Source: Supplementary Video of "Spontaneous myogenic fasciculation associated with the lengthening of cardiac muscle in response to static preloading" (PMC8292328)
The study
The authors isolate papillary muscle fibre bundles (about 0.5 mm diameter) from the left ventricle of 4-week-old male Kunming mice, lengthen them to set preloads, apply rapid small stretches (0.05 mm at 5 µm/ms) with a stepper motor, then hold the length while recording tension. Some bundles are intact; others have membranes permeabilised with a CfTX-1 peptide.

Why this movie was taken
It accompanies the imaging of intracellular calcium in stretched fibres. Fibres were loaded with the calcium dye Fluo-3 AM (green, brighter when calcium rises), excited at 499 nm with emission at 528 nm, and filmed through an inverted microscope at low illumination. Single panel; no clock, scale bar or labels in the frames seen. Brightness is qualitative, not a calibrated concentration. Not stated: frame interval, preload level, intact or permeabilised, and whether the stretch itself is within the clip. The dark round spots are not explained.

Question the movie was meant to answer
Does the calcium signal in cardiac muscle fibres change in space or time in connection with a stretch and holding at the new length, and if so, where and how?

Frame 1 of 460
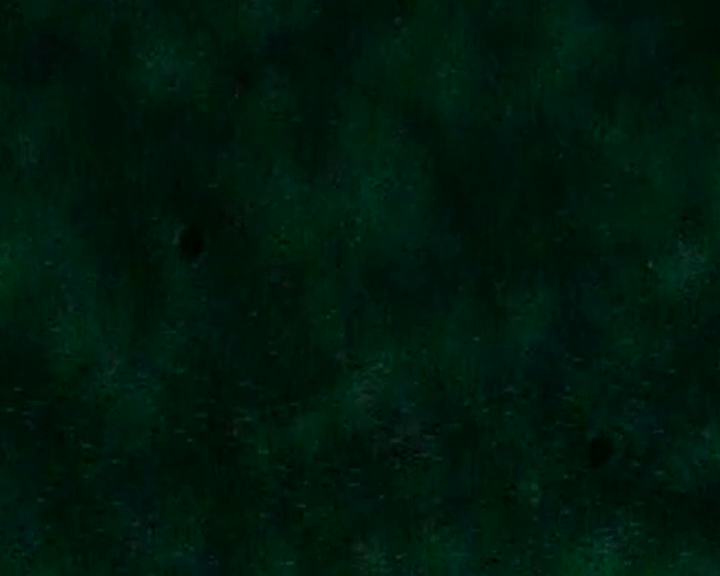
The tissue is a papillary muscle bundle from the mouse left ventricle, a cable of cardiomyocytes joined by intercalated discs and wrapped in collagen. In a beating heart, depolarisation opens L-type channels, the entering calcium triggers ryanodine receptors to release more from the sarcoplasmic reticulum, and calcium binding to troponin C lets myosin pull on actin. SERCA and the sodium-calcium exchanger then return calcium to roughly 100 nM. Stretch adds passive tension through titin and collagen. In other cardiac preparations it also raises calcium spark rate, opens mechanosensitive channels and makes myofilaments more calcium-sensitive. The experiment asks whether a quick stretch and hold changes calcium in these fibres, as reported by Fluo-3, or whether tension changes without it.

For now the bundle appears quiet: Fluo-3 fluorescence is faint and diffuse, with no cell, spark or wave front standing out, as expected if most cytosolic calcium is low. The weak cloudy patches probably reflect uneven dye loading and out-of-focus cells in a thick bundle, rather than local release; fine specks are near the noise at this illumination. One frame cannot separate low calcium from poor loading, or show whether the fibre has already been stretched, so this serves only as a starting reference.

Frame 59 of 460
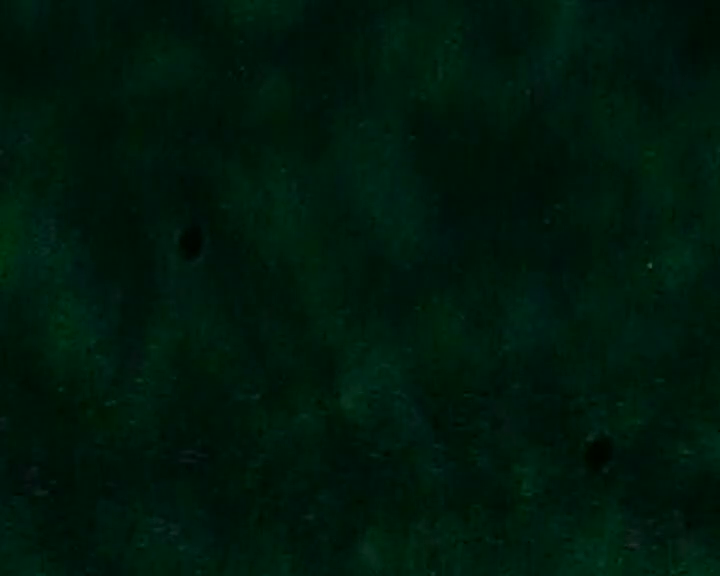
The bundle stays quiet, with no calcium transient or travelling wave visible over this interval. Fluo-3 remains low, and the same faint cloudy patches persist in nearly the same places, including the one just below the centre. That persistence favours a fixed cause, such as uneven dye loading or tissue depth, over release events, since in isolated cardiomyocytes a spark fades within tens of milliseconds and a wave moves along the cell. The slight brightening at the left edge is no larger than the flicker between frames. One tiny speck near the right edge stays lit at the same spot, which suggests trapped dye, debris or a camera defect rather than a release site flashing on and off.

The patches also hold their positions, so the fibre shows no obvious twitch or large length change here. This fits resting cells in which SERCA and the sodium-calcium exchanger probably balance a small calcium leak. A stretch before the clip, small sparks below the noise, or events between the sampled frames remain possible.

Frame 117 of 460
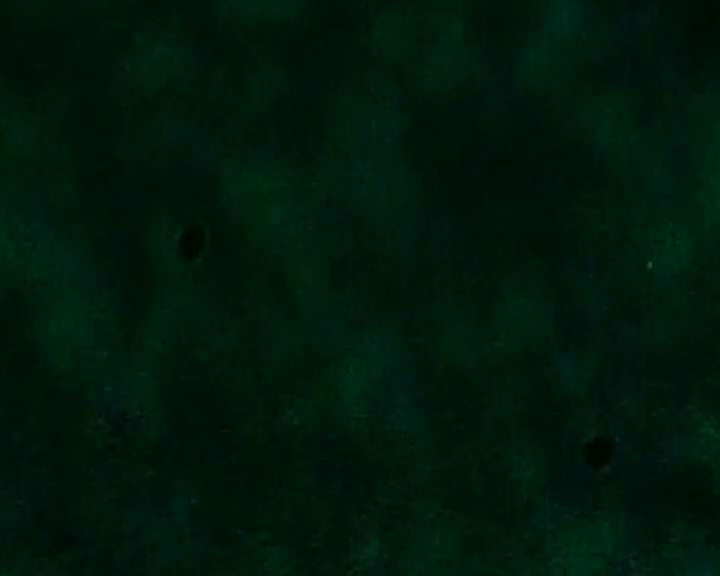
The bundle remains at rest, with no calcium transient, wave or steady climb in Fluo-3 through frame 117. Field-average fluorescence stays within about 2% of its starting level, and small changes in the patches, including the one just below the centre, come and go within the flicker. A slow calcium gain, such as sustained entry through stretch-activated channels or a leaky membrane, should lift the signal progressively, and none is visible. Extrusion and reuptake therefore probably still match entry and leak, although weak dye signal could hide a small rise.

The tissue is not perfectly still. The patches keep their arrangement but have crept together since the first frame by roughly 1% of the field width, while the dark spots and the tiny bright speck stay put. A slow, smooth creep like this could be stress relaxation in titin and collagen if the bundle was already held at a set length, or simply drift of the mount. It is far too gradual for a twitch or a quick stretch, so these frames still serve as a baseline, whether before a stretch or during a hold.

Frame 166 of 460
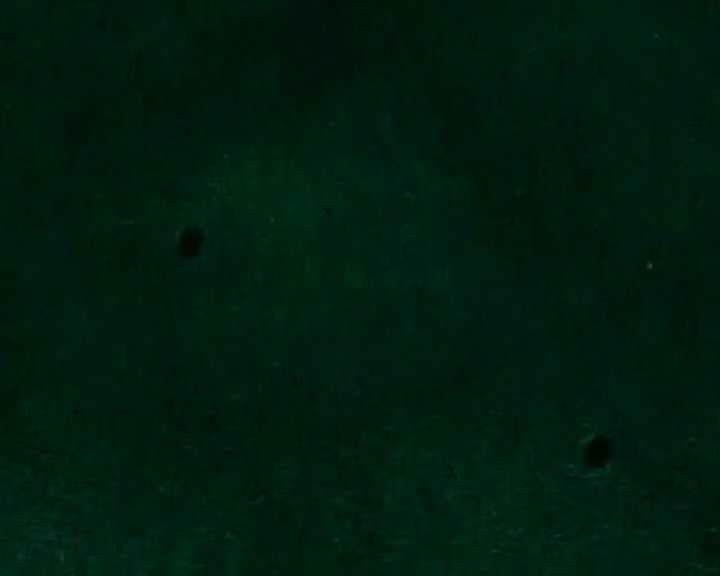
The bundle's resting pattern gives way abruptly: the cloudy patches hold through frame 164, then over frames 165 and 166 a smoother haze replaces them, with a broad faint glow near the centre and slight brightening along the lower edge. The tissue in view has probably moved or left focus. A 0.05 mm stretch at 5 µm/ms lasts only 10 ms, so it could fall between two frames, but refocusing or a cut in the clip would look similar.

The field also gains light: average Fluo-3 signal, flat since the start, rises by about 13% in these two frames, at the margins as well as the centre. Blur alone redistributes light rather than adding it, so either brighter tissue has come into view or calcium has risen in many cells at once. Release alone fits poorly, because it should brighten cells in place, whereas here former patches disappear. With no flash or wave front, a calcium rise is possible but not established, and it would be favoured if the same tissue kept brightening.

The dark spots and bright speck keep their positions while the tissue pattern changes, so they probably belong to the optics or camera, making my earlier trapped-dye suggestion less likely.

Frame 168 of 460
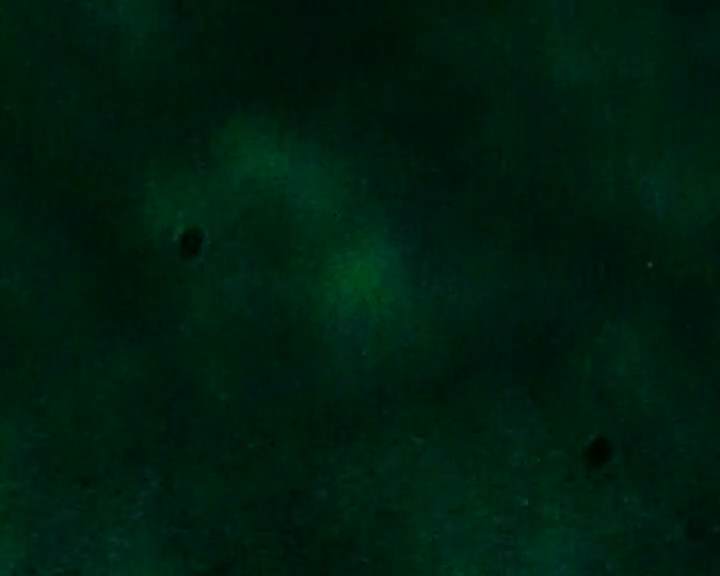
The bundle's haze resolves within two frames into a curved band of Fluo-3 signal that starts beside the left dark spot and ends in a brighter spot near the centre. Faint patches also appear toward the edges, while some of the tissue between them darkens. Raised calcium in a few cells could brighten the band and spot, for instance if stretch had triggered ryanodine receptor release or opened mechanosensitive channels. Calcium release alone would not darken the neighbouring tissue, though, so the bundle has more likely moved or come back toward focus, bringing different or better-loaded cells into view; video compression may also sharpen this step.

The band and spot emerge in place together, with no front running from one to the other, which gives no support for a calcium wave. They are wide and soft-edged, unlike single sparks. Field-average fluorescence has now climbed nearly a fifth above its earlier level, so a real calcium rise may be superimposed on the movement. Continued brightening while the pattern stays still would favour it.

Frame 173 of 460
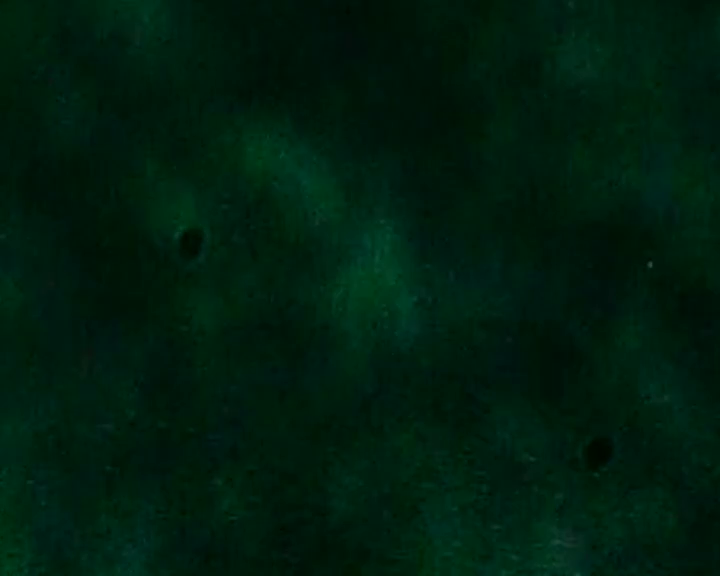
The bundle still seems to be settling mechanically rather than releasing calcium. The band and the bright spot both creep slightly to the right over these five frames, while the dark spots and bright speck stay put, so tissue is probably sliding or tilting through the focal plane. The band's edges sharpen and the spot loses its compact core, becoming longer and patchier. If a stretch has just happened, such creep could reflect titin and collagen redistributing strain during the hold, but stage drift or refocusing would look alike.

Fluo-3 does not brighten steadily in either structure, and the field average levels off, so the test I set for a calcium rise is not met. The spot's lengthening toward the band could be calcium spreading within or between cells, but no front advances, and its peak dims slightly as it widens. A small rise hidden by the motion remains possible.

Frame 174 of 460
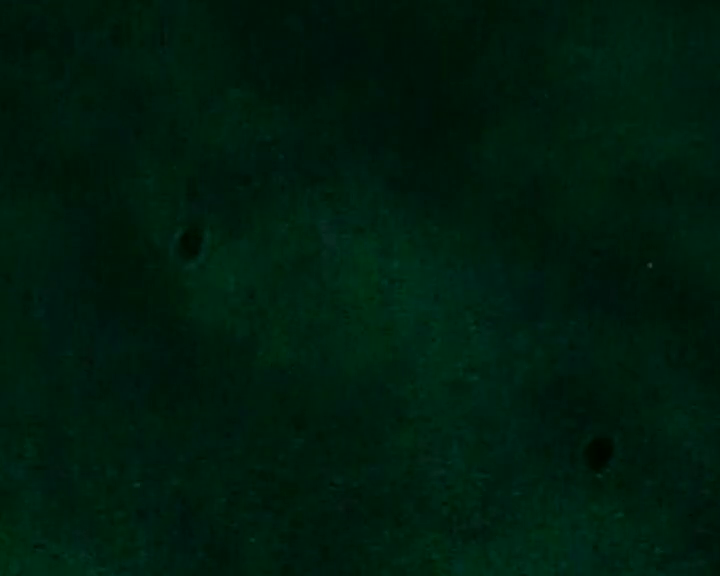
The bundle has shifted again, and this is better explained by tissue moving or losing focus than by calcium being cleared. The curved band and its patchy spot disappear within one frame, and a broad, weak haze now covers the centre and reaches into tissue that was dark beside and below the spot. Pumping by SERCA and the sodium-calcium exchanger would dim Fluo-3 in place. It would not also fill neighbouring gaps, nor erase the separate patches near the edges at the same moment. Calcium spreading outward could fill gaps, but no front or intermediate step is visible, and diffusion across so much tissue in one frame is unlikely.

The haze resembles the one at frame 166, so my reading of gradual settling after a stretch now looks too simple: the movement is stepwise. Repeated stretches, a twitch, refocusing or a cut could each produce it. A twitch would normally come with a calcium transient, and Fluo-3 shows no flash, although motion could hide a small one.

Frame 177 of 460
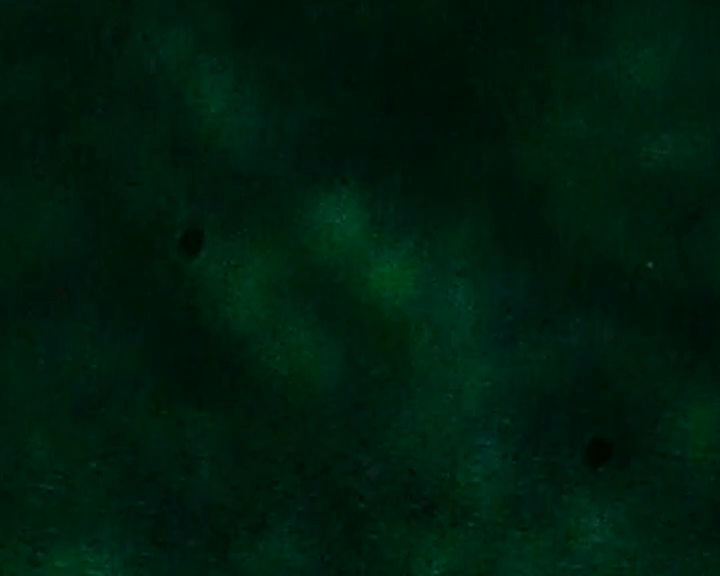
The bundle has been displaced rather than firing a calcium transient. The haze separates through an intermediate step at frame 175 into two roughly parallel, oblique streaks of Fluo-3 signal by frame 176: a broad one beginning beside the left dark spot, and a pair of patches near the centre. Much of this is the earlier curved band carried along: its left end now matches the broad streak and its arch matches the upper central patch, moved diagonally by about 15% of the field width while the dark spots stay fixed. The shift runs along the streaks, which may be neighbouring groups of cardiomyocytes aligned with the fibre, though no cell borders confirm this. A quick stretch would carry tissue this way; a stage movement or slip of the mount would look the same.

From 176 to 177 the streaks mostly stay put. The lower central patch becomes slightly brighter and more compact while the broad streak dims a little, so a small local calcium rise is possible, but one frame is not enough to establish it, and no wave front links the patches.

The intermediate step makes a simple cut less likely here, though compression could blend frames. A second abrupt shift suggests repeated movement rather than one stretch and hold.

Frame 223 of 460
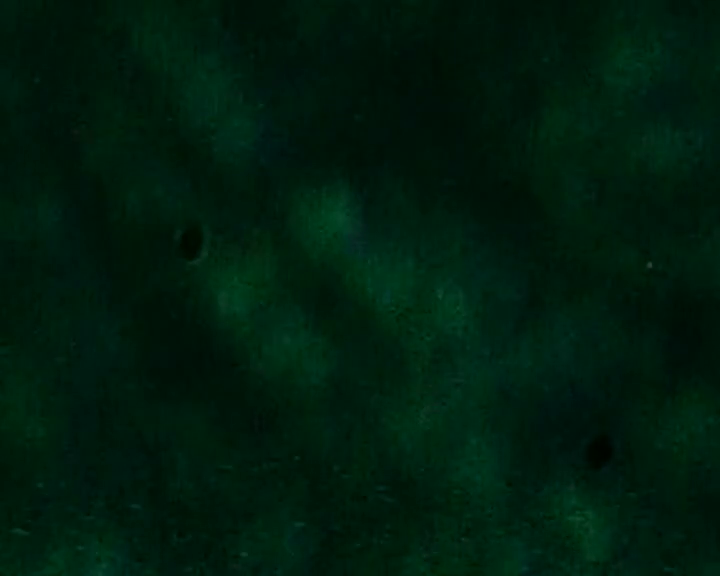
The bundle has settled into a nearly steady state, with no abrupt calcium transient or wave visible. The two oblique streaks and the outlying patches keep their arrangement through frame 223, and the dark gap between the streaks remains. The upper central patch creeps slightly leftward while the fixed dark spots stay put, so a little tissue motion continues. This is consistent with stress relaxation during a hold, but drift or a refocused view would look the same.

The possible local calcium rise at frame 177 is not supported: the lower central patch dims by frame 185, regains its brightness by 195 and fades again. The broad streak gains about a tenth in Fluo-3 signal up to frame 191, then returns to its starting level by about 201. A mild, slow calcium rise and recovery in those cells is possible, but the tissue is creeping at the same time. Any extra entry through stretch-activated channels is therefore probably small or matched by SERCA and sodium-calcium exchange, since the field average does not climb. The streaks' persistence fits stable differences in dye loading, depth or resting calcium between groups of cells, and their brightness alone cannot separate these.

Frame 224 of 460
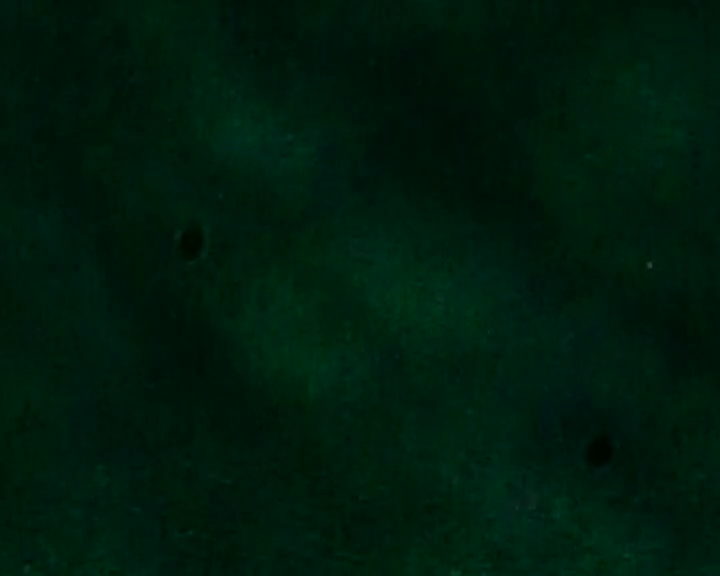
The bundle has jerked again after about 45 nearly steady frames, and mechanical displacement explains this better than calcium being cleared. Within one frame the two streaks of Fluo-3 signal blur into a haze, the upper central patch loses its compact core, and the dark gap between the streaks partly fills. Pumping by SERCA and the sodium-calcium exchanger would dim cells in place without brightening that gap.

The remaining soft patches, including those above and below the central area, seem offset down and to the right, roughly along the streaks, while the dark spots stay fixed. If the streaks follow the fibre axis, this direction would suit a quick stretch or a twitch, with blur from motion or lost focus. Stage movement remains possible, and matching blurred patches is uncertain.

Fluo-3 shows no flash or wave front, so a calcium-driven twitch has no visible support. The previous steady state was therefore only a pause between movements, which so far come at irregular intervals.

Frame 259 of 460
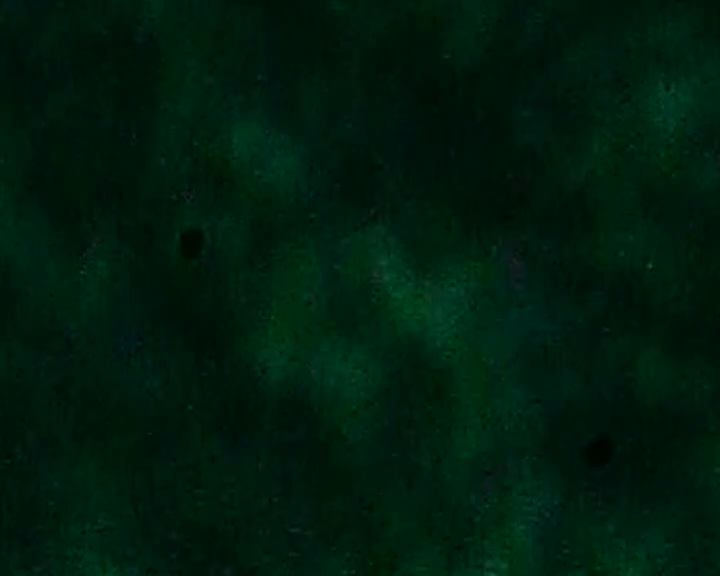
The bundle comes to rest in a new position. By frame 228 the haze has separated again into the broad streak and the paired central patches, but the whole pattern now sits farther along the streak direction than before the jerk, by about 8% of the field width, and it stays there. The shift is similar across the view, so tissue was carried past the fixed dark spots with little measurable lengthening within the field. A lasting shift suits a step in bundle length, or a stage movement or slip, and argues against a reversible twitch.

From 230 to about 250 Fluo-3 stays level, giving no sign of progressive calcium entry after the displacement; field-average signal is in fact about 4% lower than before it.

After a small dip at 255 the paired central patches brighten from 257 and by 259 merge into one oblique band, while their lower-left neighbour does not. A local calcium rise in a few cells would look like this. Grain also increases at 259, but it does so every fourth frame from video compression, whereas the brightening builds across frames with and without it. Tilt or focus change remains possible, so what follows in these cells matters.

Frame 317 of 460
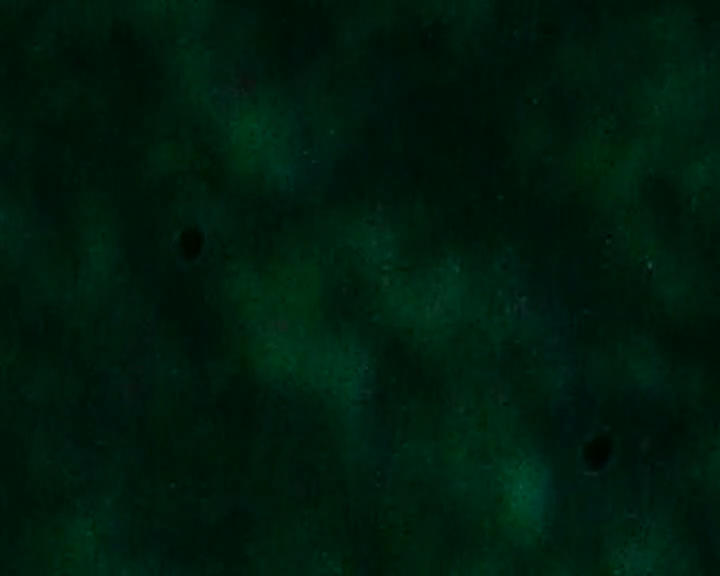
The central cells complete a brief Fluo-3 transient and then return to rest. The paired patches peak at frame 260, about 20% above their earlier level, dip below it by 264 to 265 and recover by about 268. The rise lasts only a few frames and stands far outside the flicker. It builds in place, with no wave front. The streak above it slides along its length and back, peaking two frames later at 262, while the patch beside the right-hand dark spot is dimmer. A calcium release followed by a small local twitch would give this order. A mechanical nudge tilting tissue through the focal plane could do so too, and better explains the dip and the opposite change elsewhere.

The transient is too short for sustained entry through stretch-activated channels, and nothing like it recurs up to 317.

The patch to the lower left of the right-hand dark spot becomes more compact and brighter between 288 and 317. A few cells there may be gaining calcium slowly, but slight drift into focus would do the same, since the tissue is creeping slowly back toward its position before the jerk. The streaks otherwise keep their arrangement.

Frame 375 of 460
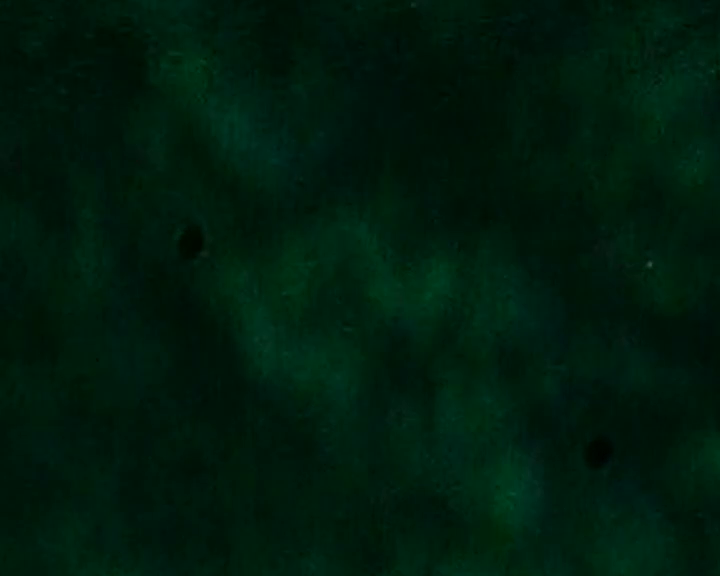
The central cells fire a second brief Fluo-3 transient, and the slow calcium gain I suggested beside the right-hand dark spot is not supported. The paired patches jump from frame 325 to a peak at 327, again about a fifth above their resting level, fall below it by 333 and recover by 336. This comes 67 frames after the first peak and repeats its shape, so random flicker or compression is an unlikely cause.

Intermittent calcium release in the same few cells could do this, with SERCA and sodium-calcium exchange clearing each rise. However, no wave front spreads from them, the dark gap between the streaks partly fills, and the patch near the right-hand dark spot dims in the same frames, as it did before. Opposite changes in separate places fit a small recurring tilt or focus shift, perhaps from a local twitch or an outside disturbance, at least as well. No large slide of the neighbouring streak accompanies this one.

From 346 to 375 the streaks persist without a lasting rise, and the whole pattern continues to creep slowly back along the streak direction. Calcium entry and removal seem roughly balanced between the brief events.

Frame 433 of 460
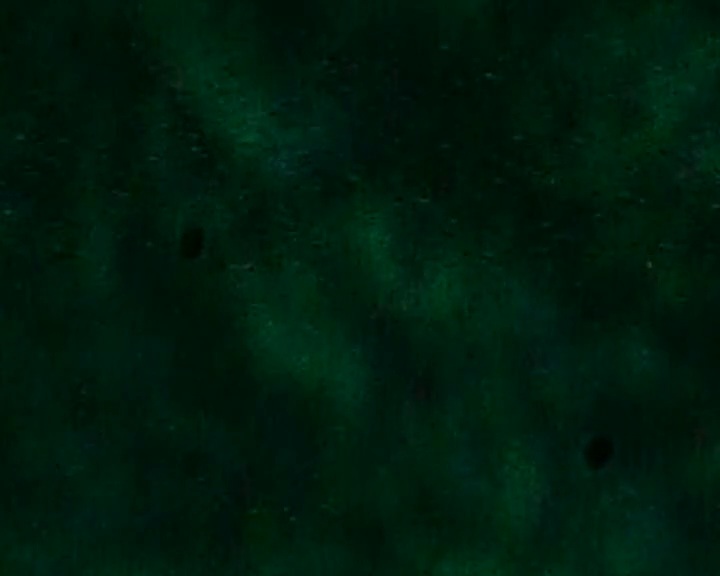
The central cells show a third brief Fluo-3 transient during this interval. The paired patches rise from about frame 389, peak at 392, dip by 397 and recover by 402, roughly 13% above rest and so weaker than the earlier two. The peak follows the second by about 66 frames, close to the earlier spacing of 67, and the patch beside the right-hand dark spot again dims as they brighten. A near-regular recurrence points to a repeating cause: a slow spontaneous rhythm of calcium release and local contraction in these cells, or a periodic mechanical disturbance such as solution flow. Synchronised spontaneous release has been seen in rat trabeculae under isoproterenol and caffeine (PMC6062622), so it is possible in principle, but this clip cannot choose between them.

Between events the two oblique streaks and the dark gap persist and Fluo-3 does not climb, so there is no sign of sustained calcium entry or of another large jerk.

The patch beside the right-hand dark spot ends fainter and more diffuse than at 375. Clearance is possible, but the broad streak also loses definition near the left dark spot, so slight tilt or drift in depth is at least as likely.

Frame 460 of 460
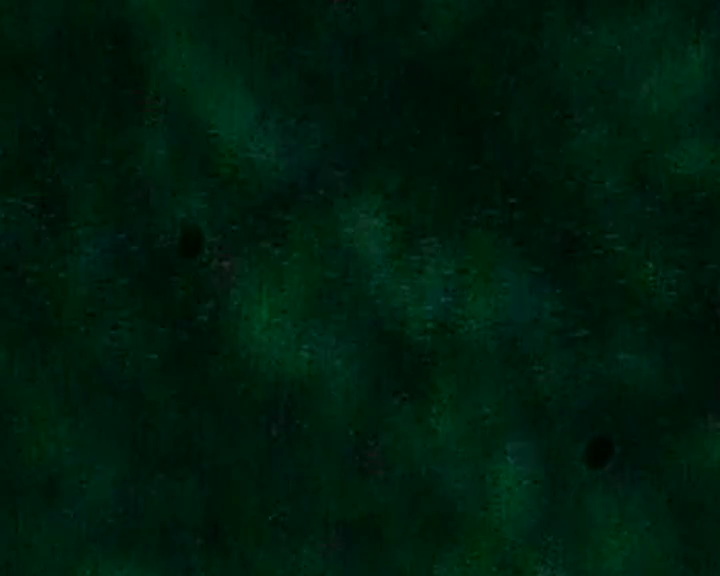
The bundle ends the clip with its pattern held and no new jerk or wave front. The paired central patches of Fluo-3 signal waver more weakly than in the earlier brief transients: they become more distinct around 451 to 454, dip by 457 and partly recover by 460. If the spacing of about 66 frames held, another transient would be due at the very end, and the clip stops too soon to show whether it occurs. The broad streak regains its end near the left dark spot, the reverse of frame 433, which suits slight tilt or depth drift. The patch beside the right-hand dark spot neither recovers to its level at 375 nor fades further, so the calcium clearance I considered at 433 is neither supported nor excluded.

Across the clip the bundle is displaced abruptly at 165 to 168, 174 to 176 and 224 to 226. The first shift coincides with a field-wide gain of nearly a fifth in signal; the other two do not raise it. After the third, the same central cells brighten briefly at 260, 327 and 392. Whether these report calcium or motion is unresolved, and no displacement is marked as a stretch. Tension changing without a calcium rise, through titin, collagen or crossbridges, remains possible but untested.

